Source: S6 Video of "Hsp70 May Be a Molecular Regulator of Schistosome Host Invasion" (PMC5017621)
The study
The authors add small molecules that act on Hsp70 or other proteins to live cercariae, the free-swimming, skin-infecting larvae of Schistosoma mansoni (NMRI strain) shed from snails, and film their behaviour in culture wells.

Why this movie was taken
It tests 115-7c, a compound described as an activator of Hsp70 protein folding that promotes the Hsp70-Hsp40 complex. Four labelled panels: 1% DMSO, the solvent control (top left), and 115-7c at 100 µM (top right), 200 µM (bottom left) and 400 µM (bottom right). Ordinary light microscopy, 10× view, no fluorescent marker. The focus is on the well bottom, so animals higher in the water may be blurred or unseen. Probably about 1,000 cercariae in 1 mL per well (stated for the matching figure). Short clips at about 2, 10 and 20 min and 1, 2, 3, 4 and 22 h after treatment; title cards and a printed clock give the time. No scale bar is given.

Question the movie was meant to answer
Does 115-7c change the behaviour, distribution or form of cercariae compared with solvent alone, and does this depend on dose and time?

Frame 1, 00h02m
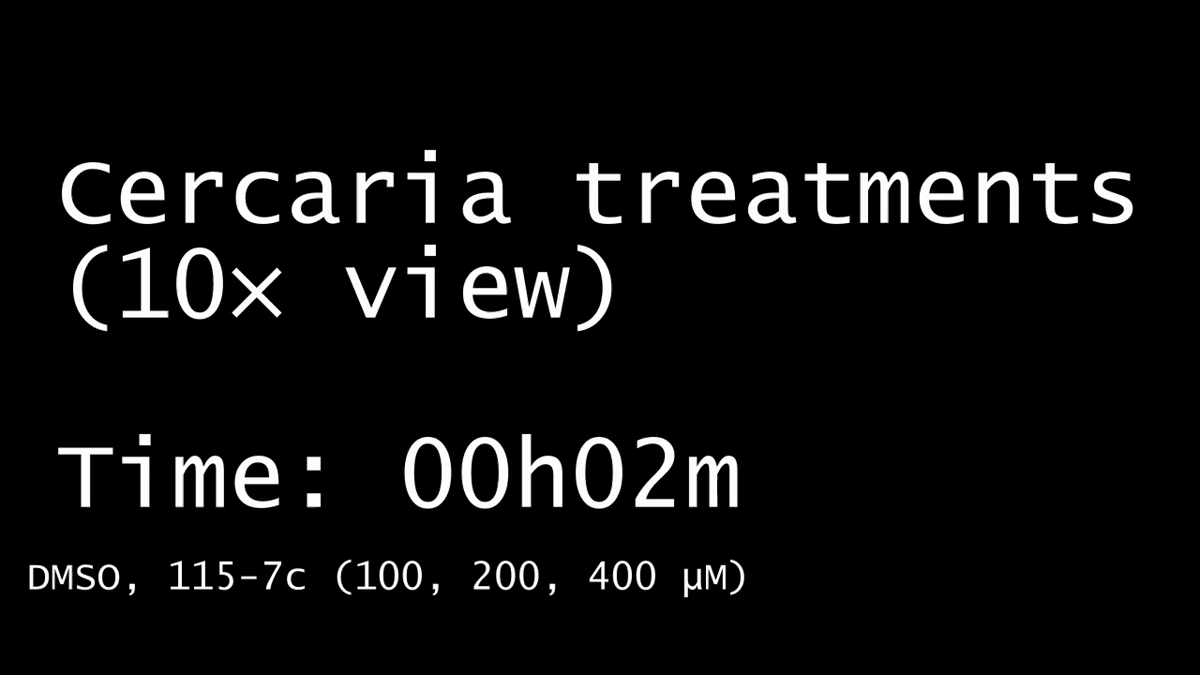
The system is the *Schistosoma mansoni* cercaria, a non-feeding larva with a muscular head, which becomes the parasite, and a forked tail, which is a disposable motor. From other work, striated muscle beats the tail in short bursts, usually tail-first, and the larva sinks passively between them. Finite glycogen stores power this swimming, so infectivity wanes within about a day. Skin lipids and warmth make the larva attach, empty its acetabular glands of proteases, shed its tail and remodel its surface into a schistosomulum.

Hsp70 is an ATP-driven chaperone. Its Hsp40 partner delivers client proteins and stimulates ATP hydrolysis, which locks the client in place. Because 115-7c favours that partnership, the experiment asks whether pushing the chaperone cycle alters swimming, settling or body form. An early effect would suggest action on existing proteins or signalling, since new protein synthesis is slower, though general toxicity at 400 µM would also have to be considered.

This title card shows no larvae; it only places the coming clips 2 minutes after exposure to DMSO or 100, 200 or 400 µM 115-7c. Their state is therefore still unknown. Healthy controls should probably swim intermittently, with many larvae above the focused well bottom.

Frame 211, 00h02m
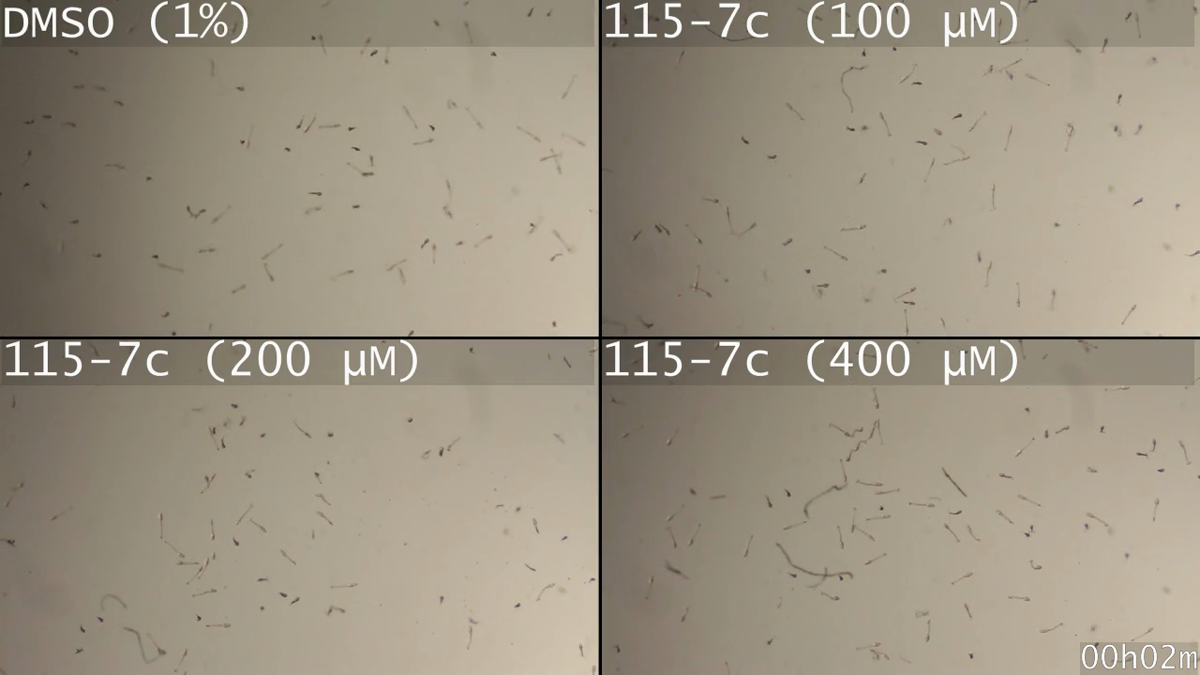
At two minutes the cercariae in all four wells are mostly intact swimmers between bursts, with no clear dose effect yet. Slender larvae, many with the thick head and thin tail still joined, are scattered at broadly similar density in DMSO and at every 115-7c dose. Most hold position over this brief interval, while a few relocate or turn in DMSO and at 200 µM, and one control larva that was blurred by apparent tail beating has moved away. This fits the intermittent swimming expected of cercariae: tail muscle fires briefly, then rests, sparing glycogen.

Larvae seen as short dark commas are probably tilted or hanging vertically, so they need not be contracted or tailless. The long curved strands in the treated wells stay still and far exceed a larva's length, so they are probably fibres rather than clumped larvae.

Any effect on chaperone cycling has therefore not visibly disabled the larvae, although stillness alone cannot separate resting from early paralysis.

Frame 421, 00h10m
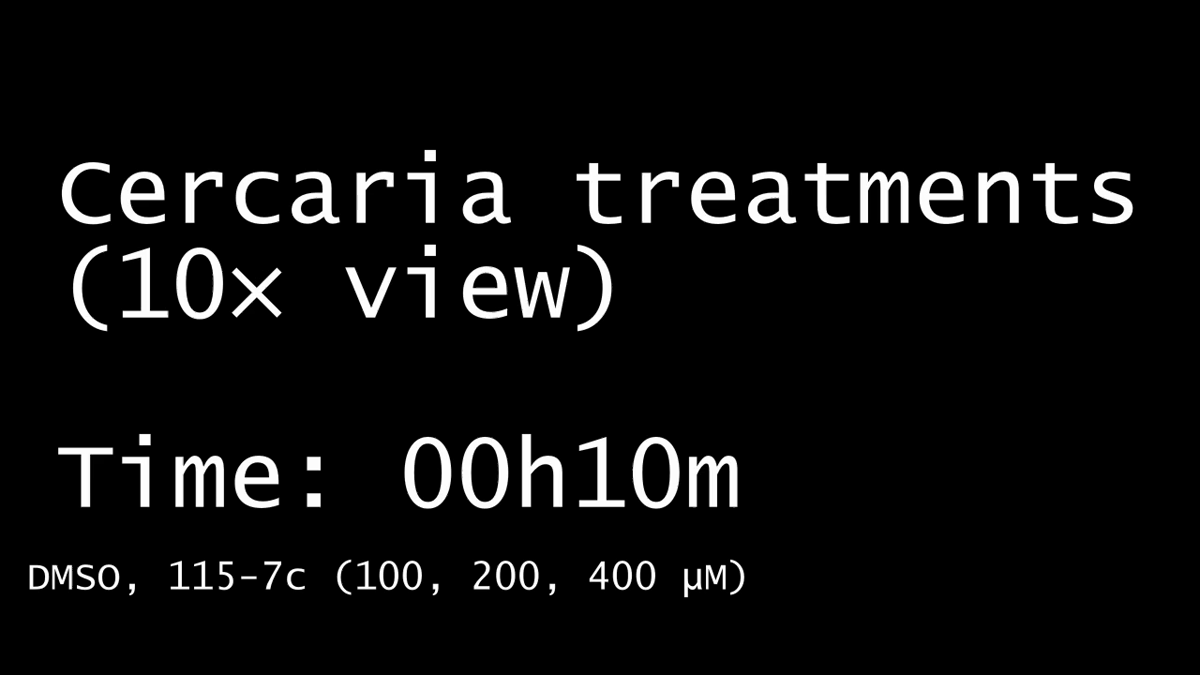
Through the rest of the two-minute clip, the larvae keep alternating bursts and rests, so their tail motor still works in every well, but fewer larvae move as the dose rises. In DMSO, several larvae turn into brief fan- or cross-shaped blurs, probably tails beating during the exposure, and about seven in ten of the larvae that can be traced leave their place within the clip. About two thirds do so at 100 µM, just over half at 200 µM and about four in ten at 400 µM. At 200 µM, members of a small loose group change position while neighbours stay put.

This could be a first quieting of the tail muscle or its nerves. It rests on one short clip per well, however, and water still moving after the drug was mixed in could also carry larvae. Some control larvae never move either, so stillness in one larva is not evidence of drug paralysis.

The card now marks 10 minutes and shows no larvae. The unfilmed gap gives 115-7c more time to cross the glycocalyx-covered tegument and reach muscle or nerve, so a clearer change in swimming or settling could appear next.

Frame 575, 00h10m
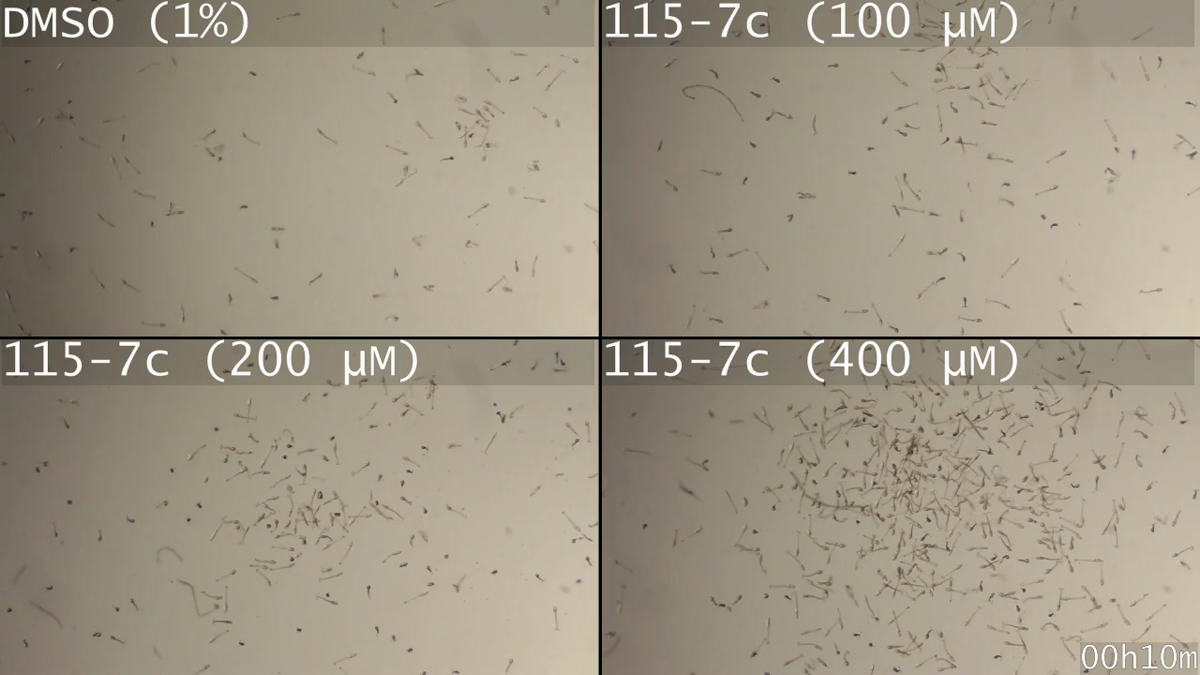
By 10 minutes, larvae have gathered on the well bottom in step with the 115-7c dose, the first sign that the compound alters their behaviour. At 400 µM a dense, overlapping crowd fills the middle of the view, and at 200 µM a looser crowd has formed. At 100 µM the larvae stay mostly dispersed, with one small group, much like DMSO. Most crowded larvae still join head to tail, so settling precedes any widespread tail loss.

Cercariae sink unless their tails beat, so shorter or rarer bursts would probably bring more of them down. Sinking alone does not explain the central crowding; water movement could collect weak swimmers, or larvae could attract one another. In other work, arginine attracts these cercariae, and their gland secretions may supply it. The speed makes newly made protein an unlikely cause, but does not show that Hsp70 is the target. A single view cannot tell paralysed larvae from resting ones.

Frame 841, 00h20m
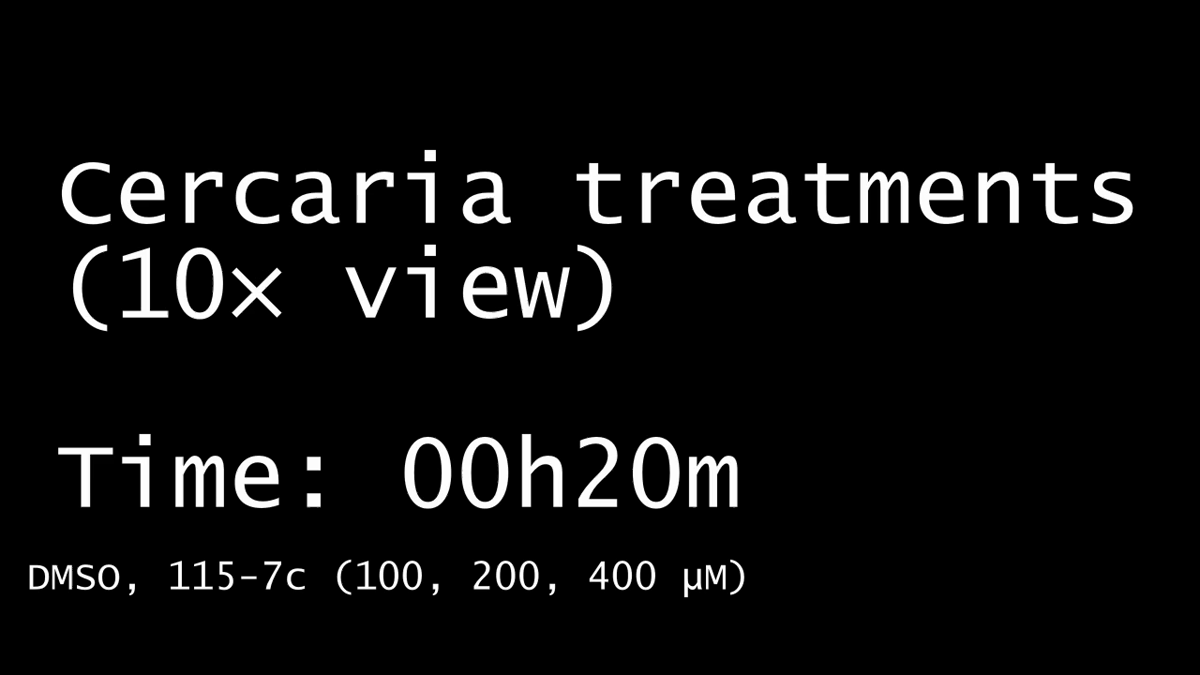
The 115-7c larvae are gathering on the bottom without being immobilised. Through the rest of the 10-minute clip, about six in ten traceable larvae leave their place in the DMSO, 200 and 400 µM wells alike, and slightly more do at 100 µM. Even in the dense 400 µM crowd, larvae blur into fan shapes as tails beat, then settle in new positions among neighbours that rest. The neuromuscular system therefore still works at every dose, and the smaller share of moving larvae at 400 µM eight minutes earlier was not a progressive paralysis.

Frequent movement that leaves the crowd in place suggests that larvae stay near the bottom, return to it, or make bursts too short to carry them away. Attraction between neighbours could do the same.

DMSO larvae again mix resting and active animals. A small cluster keeps changing orientation almost in place, while several neighbours never move. Local clustering is thus part of normal behaviour, and 115-7c probably exaggerates settling or retention rather than creating a wholly new response.

The 20-minute card shows no larvae. Denser gatherings in the next clip would support a progressive effect; dispersal would suggest a transient one.

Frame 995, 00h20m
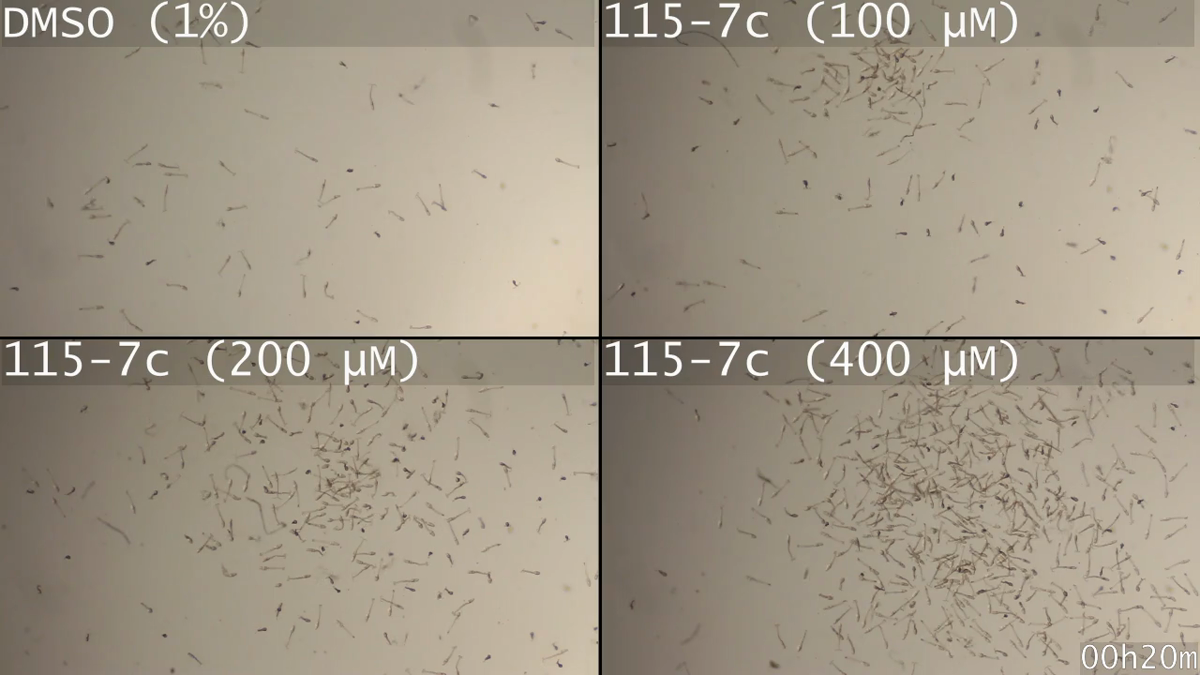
The response is strengthening at lower doses with time. At 20 minutes the small 100 µM group of the last clip has become a distinct dense gathering, while DMSO larvae remain scattered. The 200 µM larvae have packed into a tighter core with a loose halo, and the 400 µM larvae still form the largest, most crowded field. This so far favours a progressive effect over a transient one. Probably 115-7c keeps entering through the tegument, so a lower dose takes longer to reach an effective level; larvae that settle may also draw or trap others.

Heads, tails and many tail forks remain joined and extended, so neither tail shedding nor transformation explains the gathering. Most 400 µM larvae lie flat and straight, with fewer of the short, dark tilted profiles common at 100 and 200 µM. DMSO larvae in this view also show few, so posture does not yet point to weaker swimming. One view cannot show whether larvae still beat, and a cluster outside the DMSO view could be missed.

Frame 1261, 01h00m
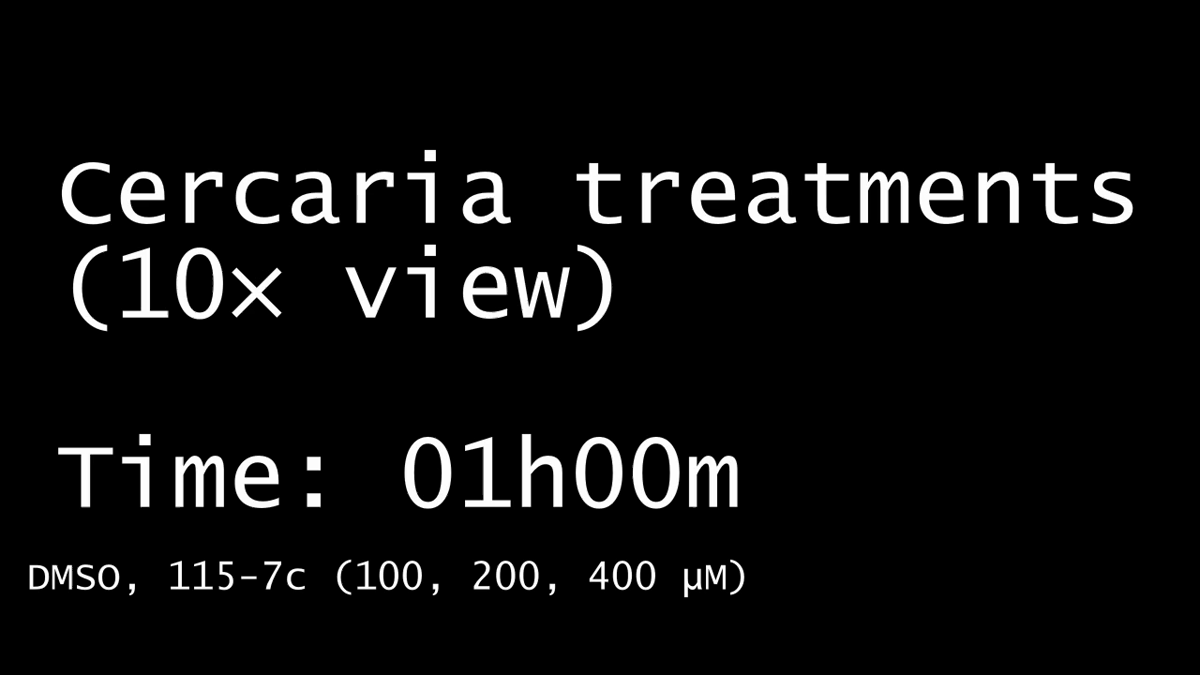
The 115-7c gatherings turn over while holding together, so at 20 minutes they are groups of larvae that are at least partly motile, not heaps of immobile bodies. Through the rest of the clip, larvae at 200 µM repeatedly turn, tilt and change neighbours around a core that persists but looks somewhat looser by the end. At 100 µM, larvae outside the group pivot or shift while the group stays in place. At 400 µM the packing inside the crowd also rearranges. About six in ten traceable larvae there end the clip in the place where they began, which is close to DMSO, where many also rest. Larvae at the highest dose are therefore no more immobile than controls over the whole clip, although they were the stillest in its first half.

DMSO larvae stay sparse, with a few turning or arriving and many resting. Retention near the bottom, perhaps from short bursts or mutual attraction, still fits best.

The one-hour card shows no larvae. Whether the 40 unfilmed minutes bring exhaustion, paralysis or recovery remains unknown.

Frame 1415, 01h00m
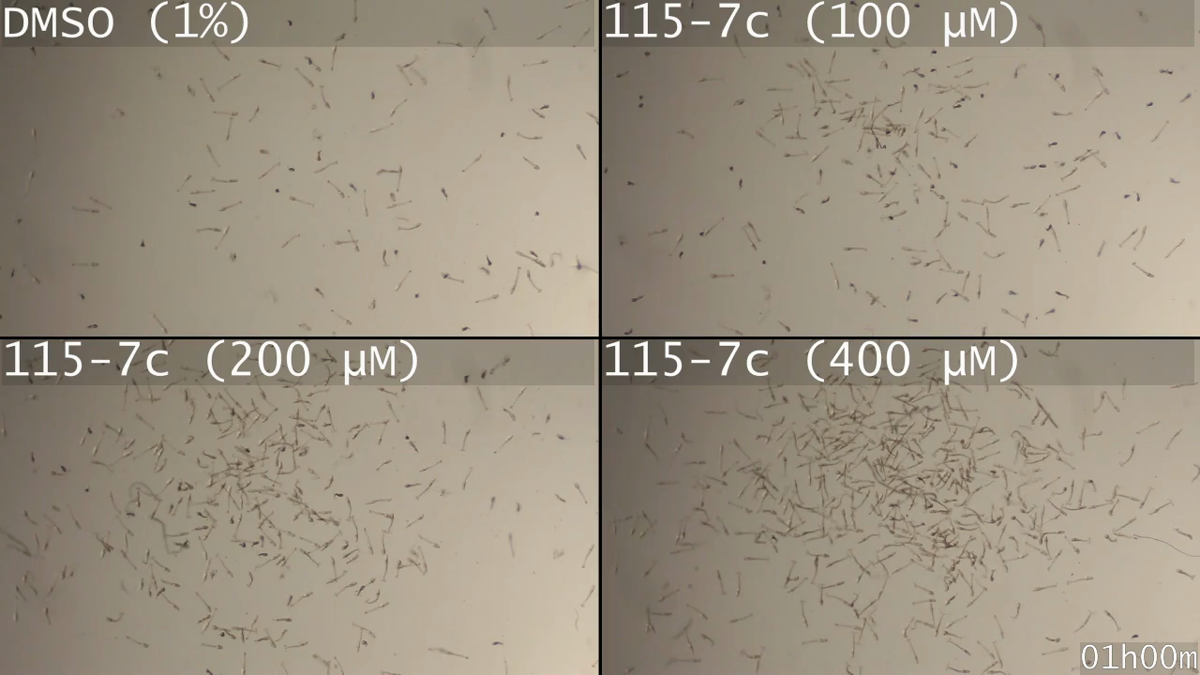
After an hour, 115-7c still holds cercariae on the well bottom in dose order, with no sign of recovery at 400 µM. That well keeps the largest, most overlapping crowd, 200 µM has a broad, looser field, 100 µM a modest gathering, and DMSO larvae stay scattered.

Posture now follows dose too. Short, dark, probably tilted larvae remain common in DMSO and at 100 µM, are fewer at 200 µM, where most now lie flat, and are scarce at 400 µM. The higher doses are therefore probably weakening the tail beats that lift and reorient larvae, whether through muscle, nerve or energy supply. A control larva with a blurred tail appears to be beating.

The 200 µM core has loosened since 20 minutes, which suggests settling over a wider area more than continued mutual attraction. Heads and tails mostly remain joined, so widespread tail shedding has not begun. One view cannot distinguish weak larvae from paralysed ones.

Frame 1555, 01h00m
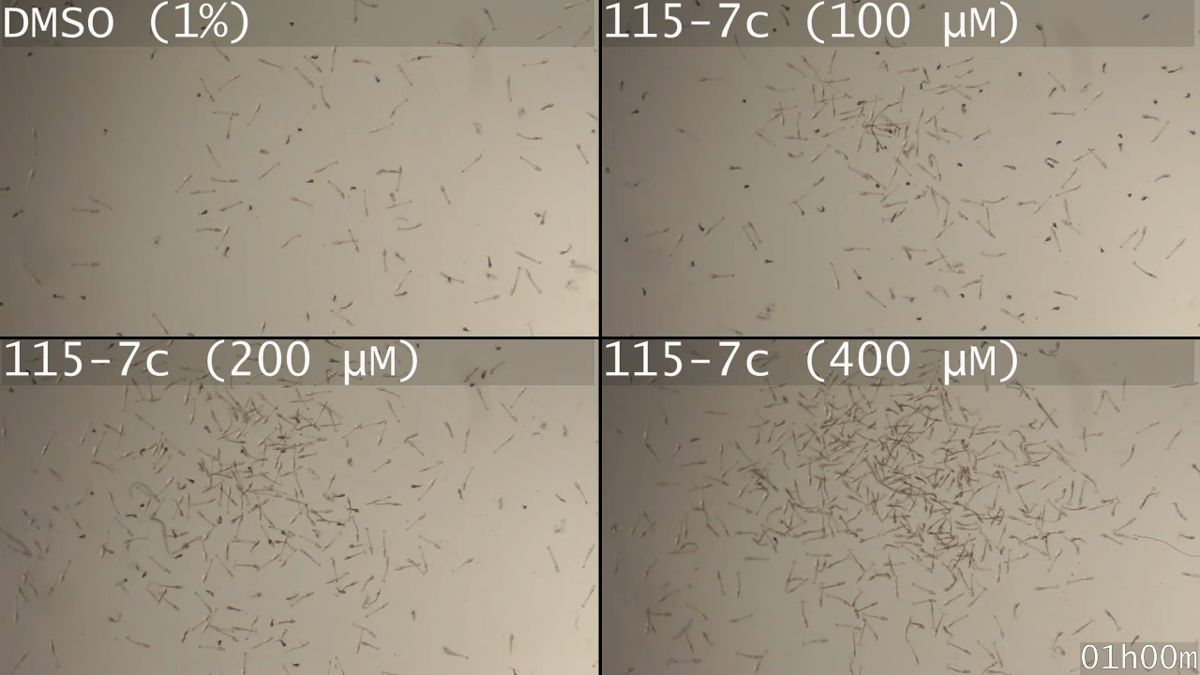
Larvae at every dose still use their tails at one hour, and the highest dose does not clearly suppress them. In this part of the clip about three quarters of traceable 400 µM larvae hold their place, hardly more than the seven in ten that rest in DMSO, while at 100 µM only about half do. Flat posture at the higher doses has therefore not yet come with a measurable loss of movement, which weakens my inference that their tail beats are failing.

At 200 µM many larvae turn and change neighbours, and a small overlapping group at the fringe of their field breaks up while the main gathering persists. At 400 µM the crowd keeps its outline, but its interior rearranges strongly. Passive jostling could add to that shifting, yet it needs some larvae to push.

At 100 µM larvae around the gathering pivot between flat and tilted postures, much as controls do. The gathering thus persists although its members move, which suggests bursts that do not carry larvae far, a return to the bottom, or mutual attraction. Heads and tails mostly stay joined, so the visible effect is still on behaviour rather than body form.

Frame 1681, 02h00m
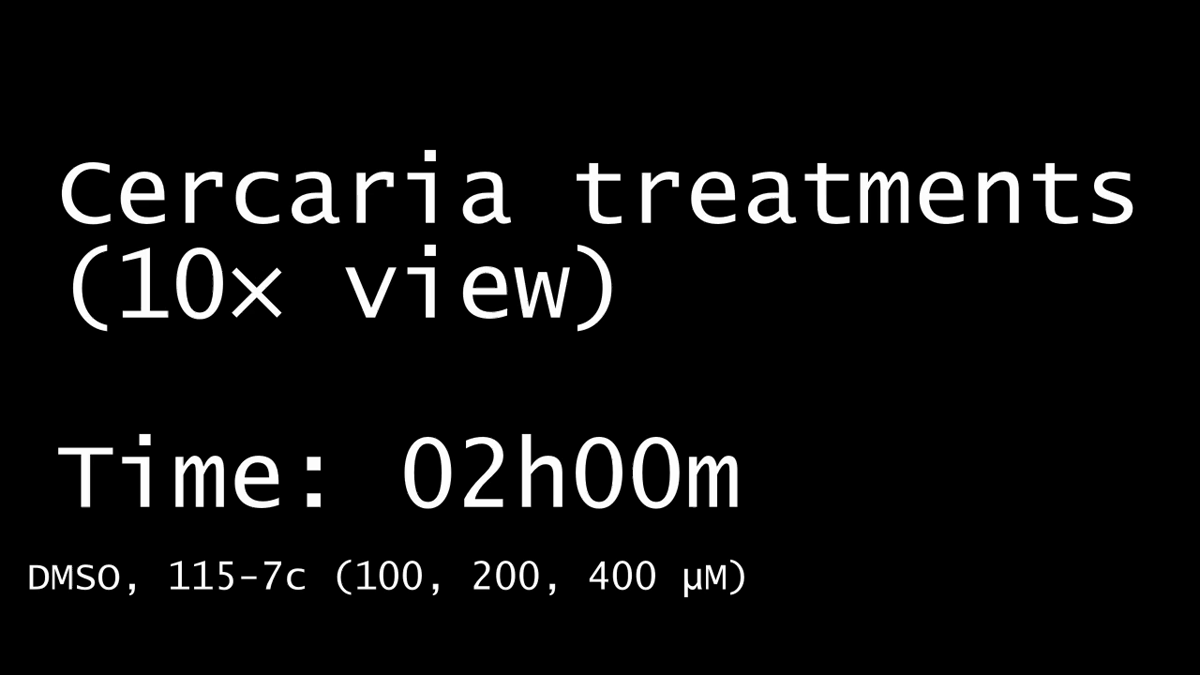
By the end of the one-hour clip, the doses still differ in where larvae lie, not clearly in how many of them move. About seven in ten traceable larvae hold their place in DMSO and at 200 µM, slightly more at 400 µM and slightly fewer at 100 µM. At 400 µM larvae along the crowd's edge mostly stay put, but larvae in its core keep changing position. At 200 µM several blur or change posture at the edge of the gathering, so their tails probably still beat, and DMSO larvae turn, arrive or leave beside many that rest throughout.

The crowd is therefore not explained simply by paralysis. The comparison has a limit: only larvae on the bottom are in focus, so controls that swim higher are not counted, and a drop in the time spent swimming at 400 µM could be missed.

The two-hour card shows no larvae. Stillness at 400 µM that clearly exceeds DMSO would favour cumulative impairment; renewed dispersal would suggest recovery.

